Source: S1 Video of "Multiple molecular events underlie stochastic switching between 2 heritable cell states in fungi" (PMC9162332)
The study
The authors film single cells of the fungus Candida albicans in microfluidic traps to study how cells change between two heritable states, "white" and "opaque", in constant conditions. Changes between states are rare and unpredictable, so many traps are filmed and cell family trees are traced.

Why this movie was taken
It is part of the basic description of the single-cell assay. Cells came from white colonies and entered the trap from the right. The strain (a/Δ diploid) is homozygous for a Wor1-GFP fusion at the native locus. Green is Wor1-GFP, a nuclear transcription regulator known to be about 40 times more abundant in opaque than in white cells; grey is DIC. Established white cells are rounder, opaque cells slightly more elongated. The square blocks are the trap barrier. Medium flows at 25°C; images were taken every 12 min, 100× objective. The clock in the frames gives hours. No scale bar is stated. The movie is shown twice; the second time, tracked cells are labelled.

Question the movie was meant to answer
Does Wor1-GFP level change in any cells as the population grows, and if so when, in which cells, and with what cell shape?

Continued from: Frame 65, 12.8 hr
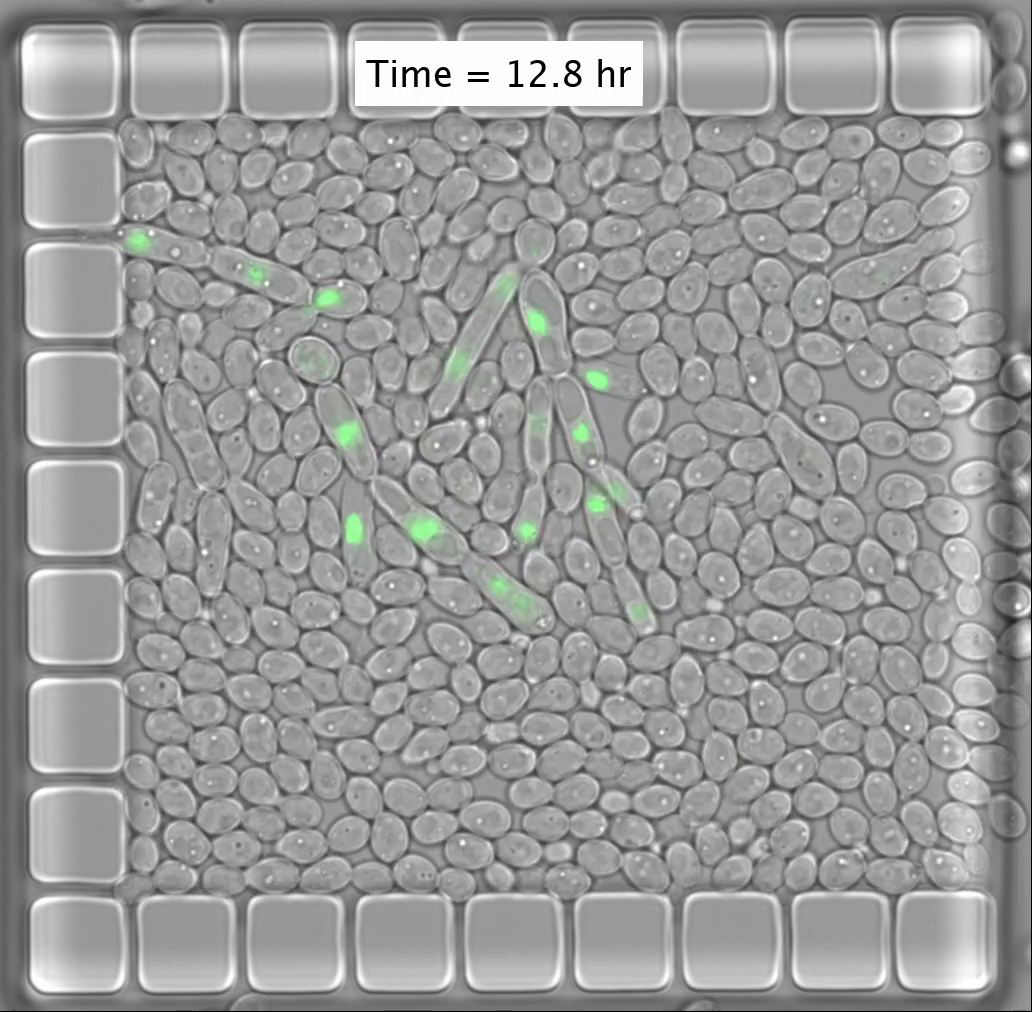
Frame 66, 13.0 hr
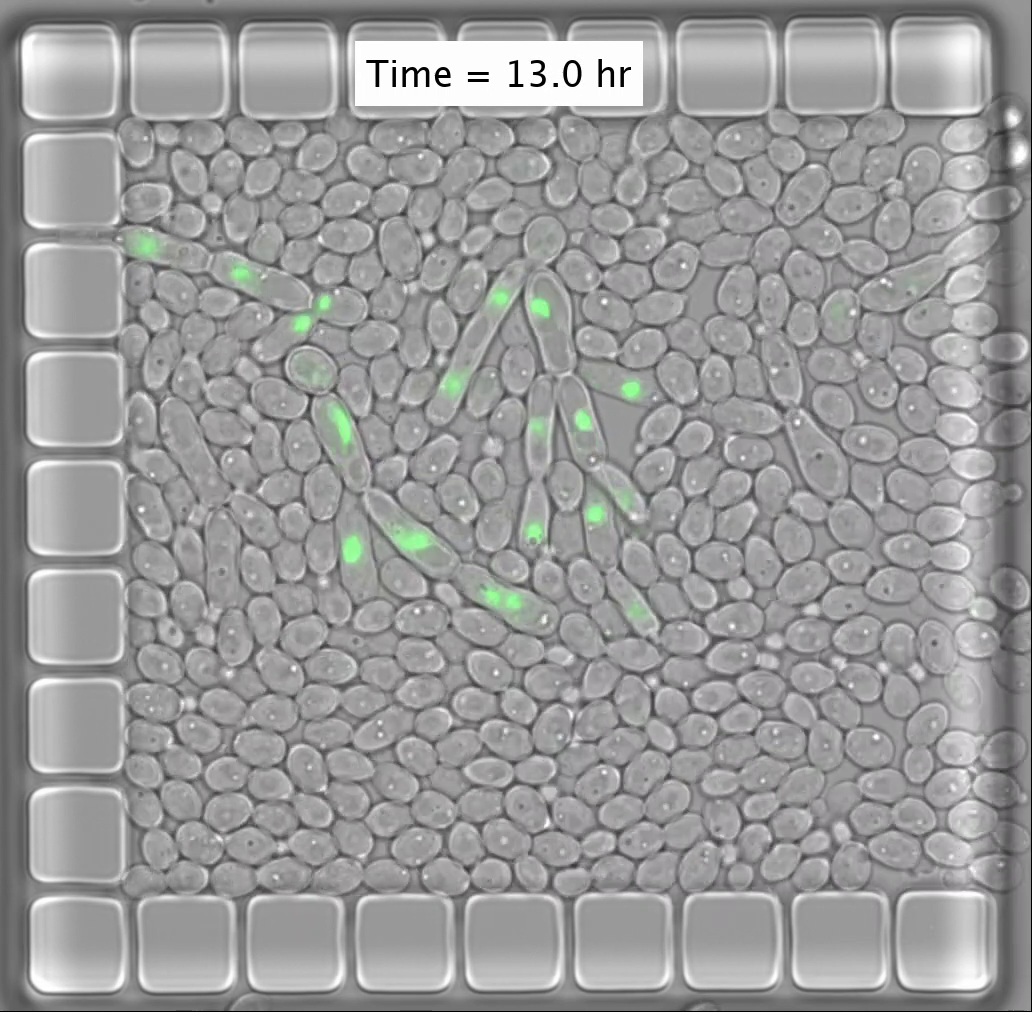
By the barrier, the bright oval hands Wor1 to its bud. Its Wor1-GFP pointed toward the neck at 12.8 hr. Now one compact body remains in the oval beside the junction and another sits just across it in the elongating bud, which was dark. The nucleus has either divided or is caught partway through the neck, since the two bodies lie close on either side. An ordinary-looking oval, not only a long cell, can thus supply a bud with Wor1.

In the slender bud, both bodies sharpen while its rounder mother keeps only faint haze. Division has therefore probably occurred inside the bud, with neither nucleus yet home.

The lower chain's end cell turns its two dim patches into two bright, compact bodies side by side. Dimming then recondensing fits mitosis within one cell, so my preference for distortion or focus is weaker, though a vacuole-indented nucleus could look similar.

In the upper family, the second bud's haze gathers somewhat, consistent with reimport. Toward the entrance, the long cell and an adjacent oval, its mother in the traced pedigree, keep only traces, near background.

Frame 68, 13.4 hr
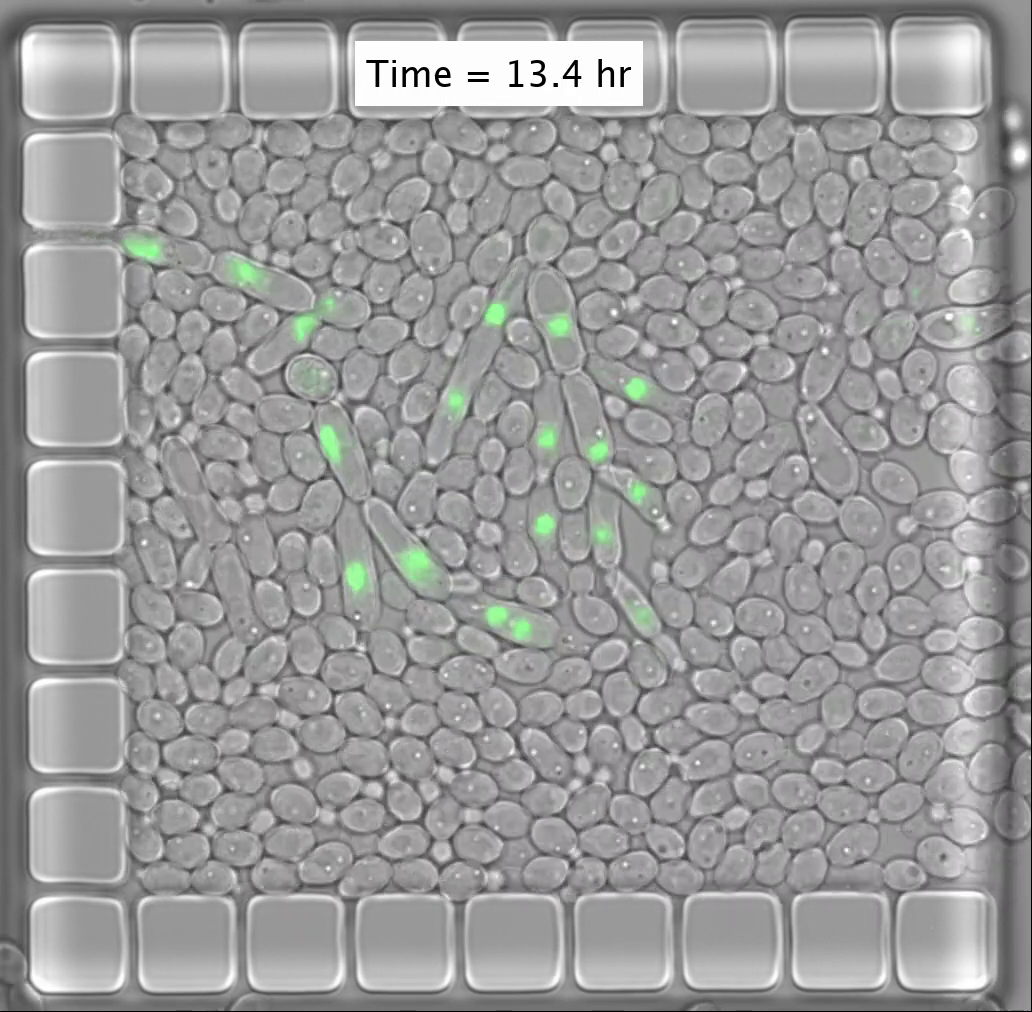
Wor1 is settling back into nuclei across the upper family, which supports reimport after mitosis. The second bud's haze condenses into a compact body, its own bud brightens, and the daughter's side bud gains a discrete nucleus. That side bud and the lowest bud seem to carry small new buds at their tips, so switched daughters probably re-enter the cycle quickly. The daughter's nucleus shifts toward its budding end.

The slender bud keeps two separated bodies while its rounder mother is now almost dark. That mother may have lost its nucleus to the bud. The lower chain's end cell also keeps two distinct, round bodies, making it probably binucleate.

By the barrier, the oval's two bodies join as a streak across the junction at 13.2 hr. By 13.4 hr most of the signal lies in the elongated bud and only a dimmer remnant stays in the oval, so the nucleus seems to be moving into the bud rather than being shared evenly.

Near the entrance, the long cell's trace gathers into a small spot, just after its oval mother showed one at 13.2 hr. Both belong to another branch of the founder's family, so an early switch there is plausible. Other elongated cells stay dark.

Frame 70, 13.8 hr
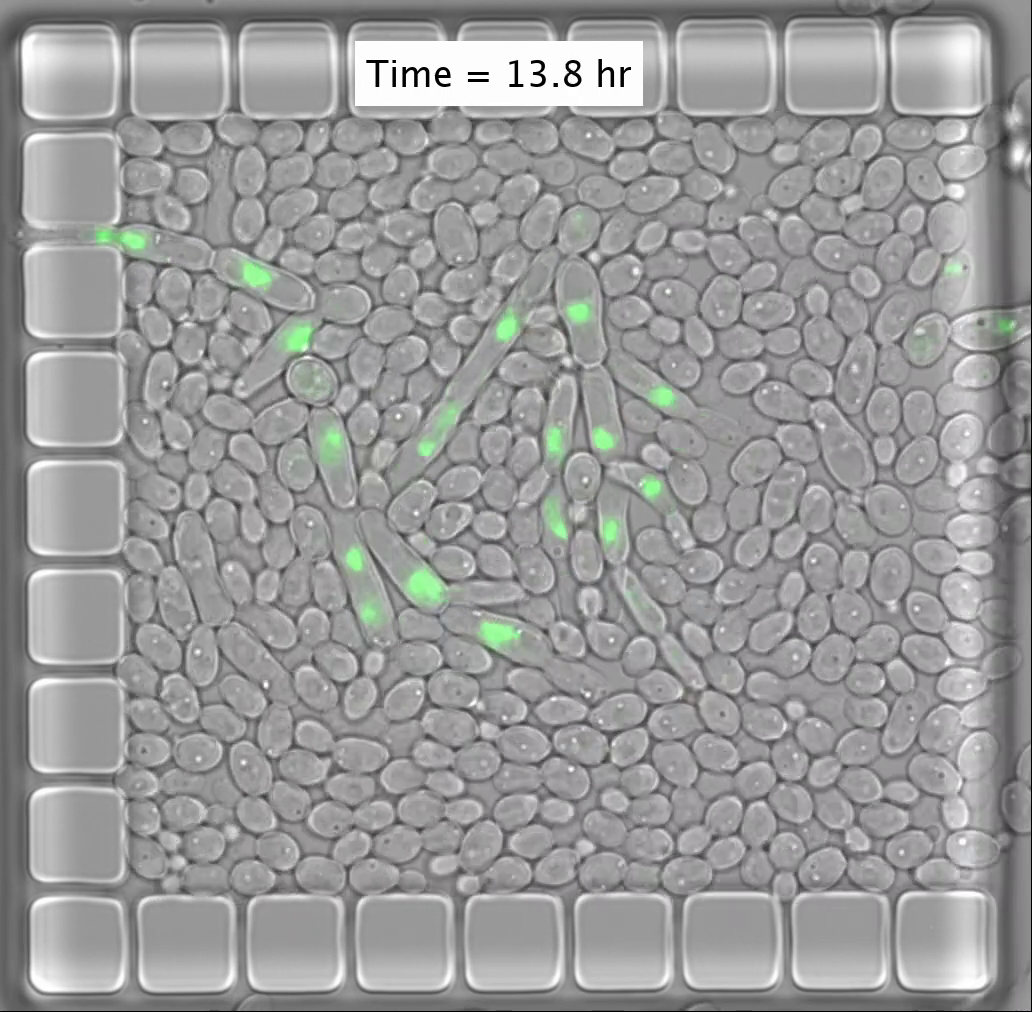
Switched cells keep growing new buds and moving nuclei, and another mother gives up her Wor1 signal to a bud. Beside the barrier, the Wor1-GFP streak across the junction withdraws into a single bright body that lies wholly in the elongated bud, leaving its oval mother dark. A whole nucleus, or both halves of a division that failed to separate, has probably moved into the bud. The slender bud's rounder mother dimmed in the same way, so white-shaped mothers may not keep high Wor1 even when their buds do.

In the lower chain, the end cell's two bodies become one broad mass, so a lobed or vacuole-indented nucleus fits at least as well as binucleation.

The chain's side bud goes from one body to two well-separated ones, which is probably mitosis. In the slender bud, the lower body lengthens toward the growing tip while the upper stays put. The lowest upper-family bud dims as its own bud lengthens, possibly another mitosis.

The cell at the barrier sends part of its signal into the gap, probably with a bud squeezing through.

At the entrance, the long cell's spot sharpens and a small cell nearby, traced as a younger sister, lights too, strengthening the case for switching there. Most ovals remain dark.

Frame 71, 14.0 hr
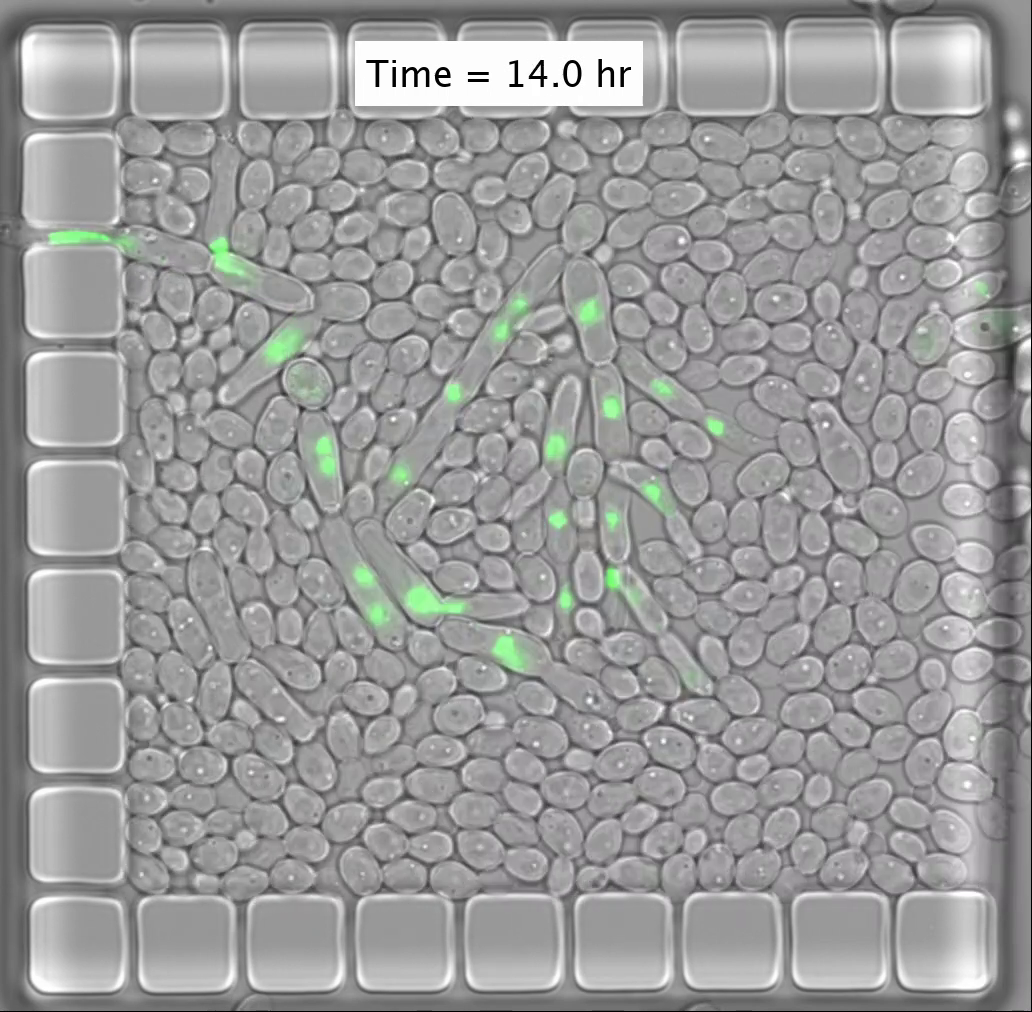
Many switched cells now enter nuclear division almost together, so high Wor1 reaches another set of buds. In the slender bud each of the two Wor1-GFP bodies becomes two, close together above and well apart below. These are probably paired mitoses in one long compartment, though I cannot exclude a septum. In the upper family, the upper cell's side bud, the second bud's own daughter and the granddaughter each place a compact body in a new bud. The lowest bud keeps haze and a fainter patch appears near its own bud's tip, which fits the mitosis I suspected.

The lower chain's middle cell and the barrier pair's inner cell push signal through necks into slender buds that were dark. The other barrier cell's nucleus now lies almost wholly in the gap, so its growing tip probably draws the nucleus along.

The chain's oldest cell turns a hazy mass into two touching bodies, either mitosis or a lobed nucleus. The entrance spot blurs, so switching there remains tentative.

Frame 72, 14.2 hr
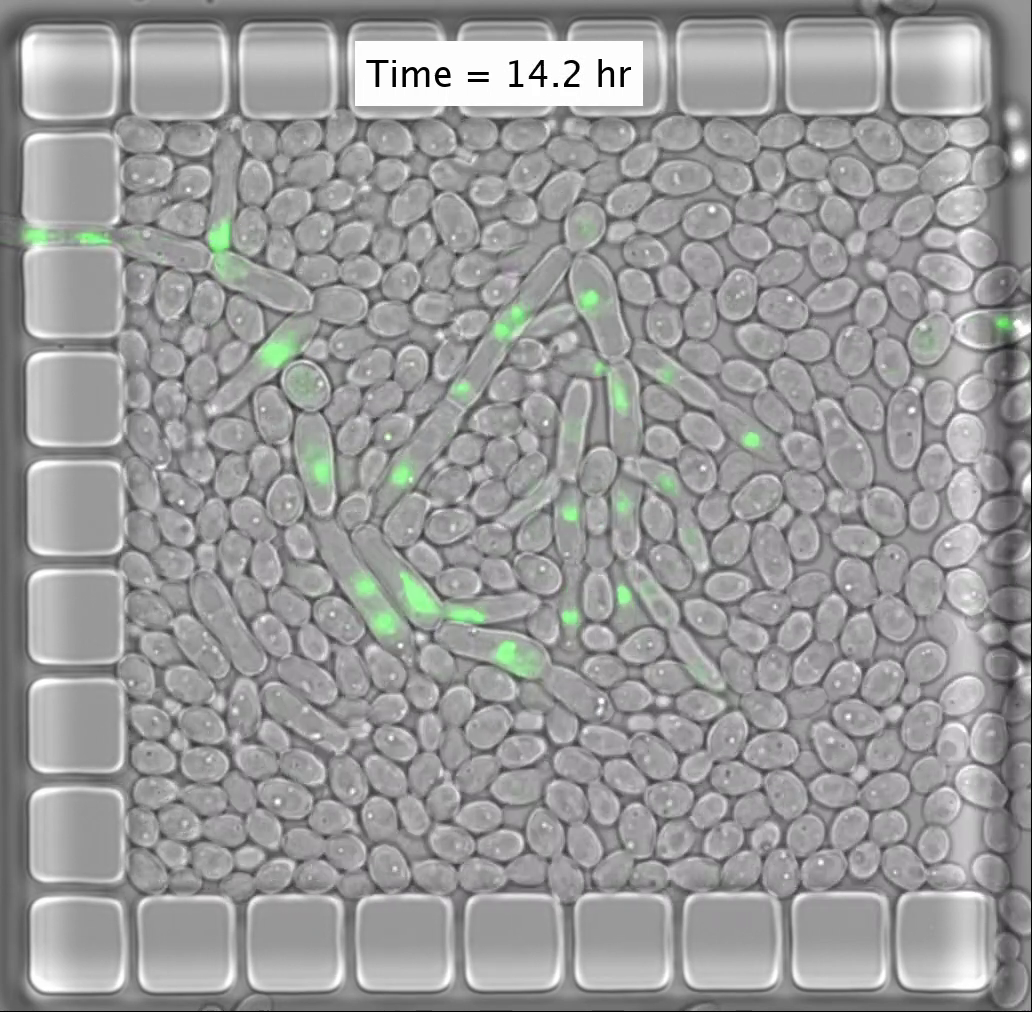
High Wor1 passes into still more buds as the mitotic wave continues through the switched families. The lower chain's middle cell now has separate Wor1-GFP masses in mother and bud. In the upper family, the daughter's nucleus stretches and a small lit body appears in another side bud, while her own earlier side bud dims as its bud lights faintly. The upper-left cell of that family dims to haze, with faint signal in its slender bud, probably mitotic dispersal. Where division finished earlier, two buds keep bright nuclei while their mothers fade, suggesting uneven reimport or sharing.

In the slender bud, a cross-wall now separates the lower two bodies, so it is no longer one compartment. The rounder mother regains only a faint spot.

The barrier gap cell splits its nucleus in two; its partner moves most signal into its bud. The chain's oldest cell returns to one main body, favouring a lobed nucleus over mitosis. At the entrance, the long cell's spot resharpens.

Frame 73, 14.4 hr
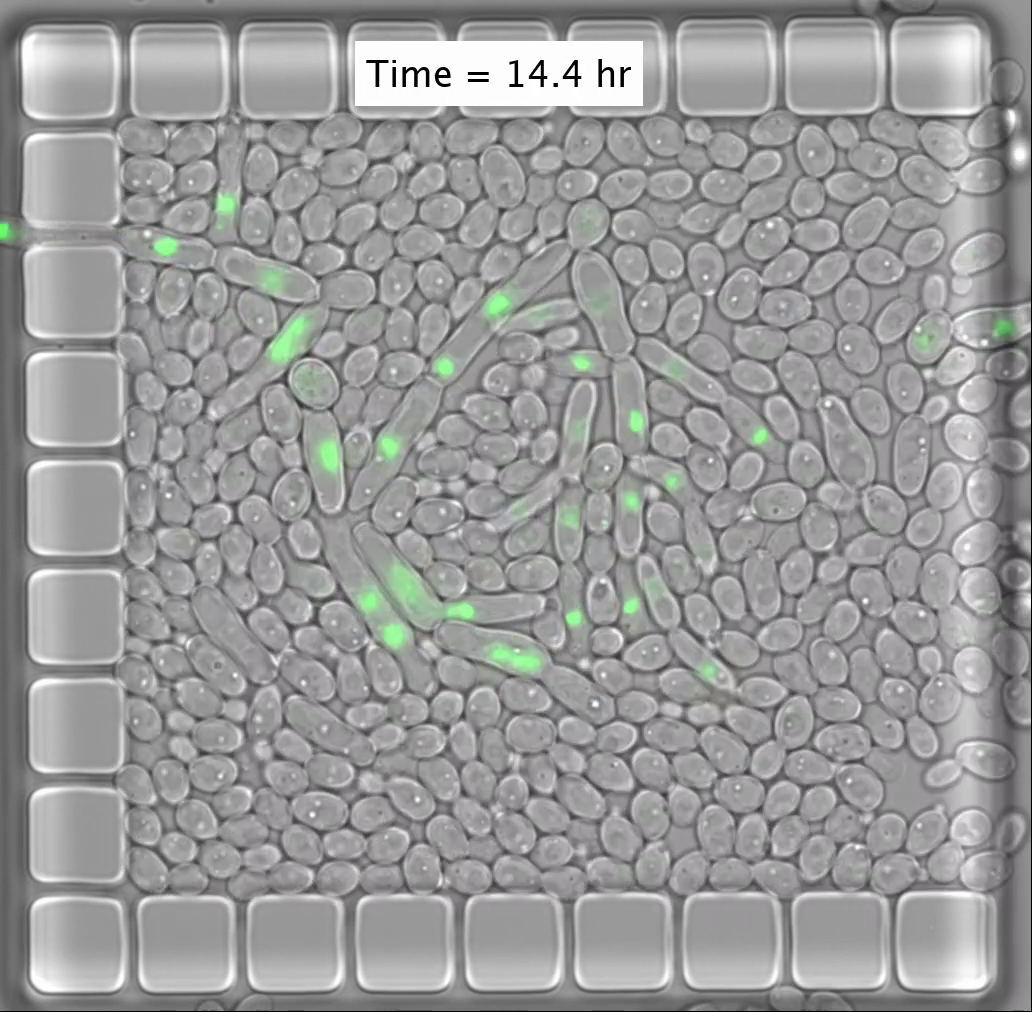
Several mitoses finish, and in many of them Wor1 becomes concentrated in the bud's nucleus before the mother's. Across the barrier gap, the two halves move apart, one outward with the growing tip and one back into the cell body, confirming division. Its partner's Wor1-GFP resolves into a compact bud nucleus and haze in the mother. The lower chain's middle cell does the same, so the mother nucleus probably reimports Wor1 later, though unequal sharing would look alike.

In the upper family, the upper cell dims to haze as haze appears in its curved side bud, which was dark. The pedigree traces that bud to the upper cell even though it lies against the slender bud, so this is probably a mitosis in the upper cell. The slender bud's upper close pair becomes one body, so a lobed nucleus fits it better than the division I suggested. The daughter and her new side bud each hold a compact nucleus, and the lowest bud's tip haze condenses.

Beside the barrier, the elongated bud that took the oval's nucleus now stretches that nucleus along its length, but no second body has separated. The entrance spot persists without clear division; most surrounding ovals remain white.

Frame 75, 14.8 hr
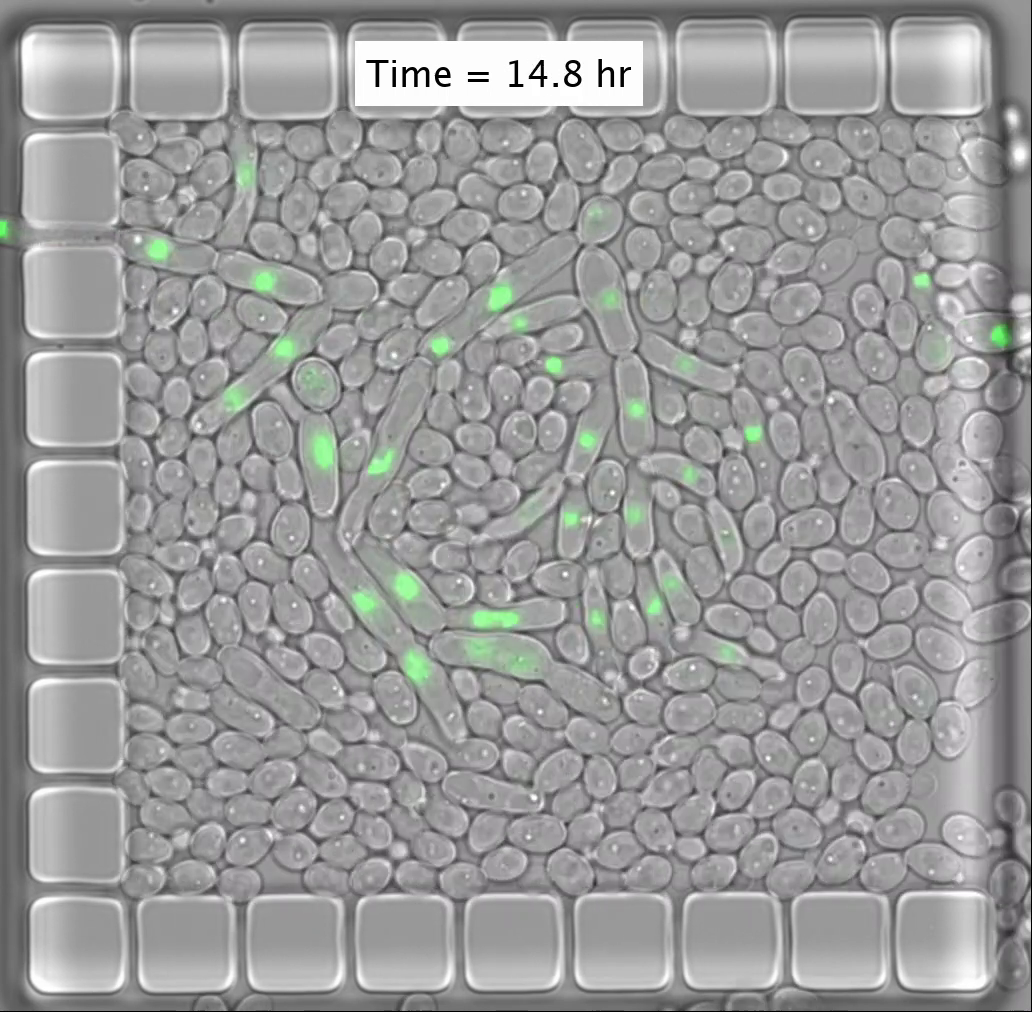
Mothers are catching up with their buds: Wor1 reappears in their nuclei after mitosis, so most of the imbalance seen at 14.4 hr was probably delayed reimport rather than unequal sharing. Hazy Wor1-GFP condenses by 14.6 hr in the barrier pair's inner cell and the lower chain's middle cell, then in several upper-family mothers, including a fainter body in the upper cell.

Beside the barrier, the elongated bud that took over the oval's nucleus completes a convincing division. Its stretched nucleus becomes two well-separated bodies by 14.6 hr, one in the previously dark outgrowth, and they remain apart. Its oval mother stays dark, so delayed reimport does not explain every mother: here Wor1 is carried on by the long bud alone.

The lower chain's end cell loses its compact mass and fills with haze, probably mitotic dispersal. In the slender bud, the lower nucleus moves toward the narrowing tip, and one side-bud nucleus in the chain advances similarly, perhaps before division.

At the entrance, a compact bright spot appears beside the patchy cell, but it may have arrived with the flow. Most ovals remain white.

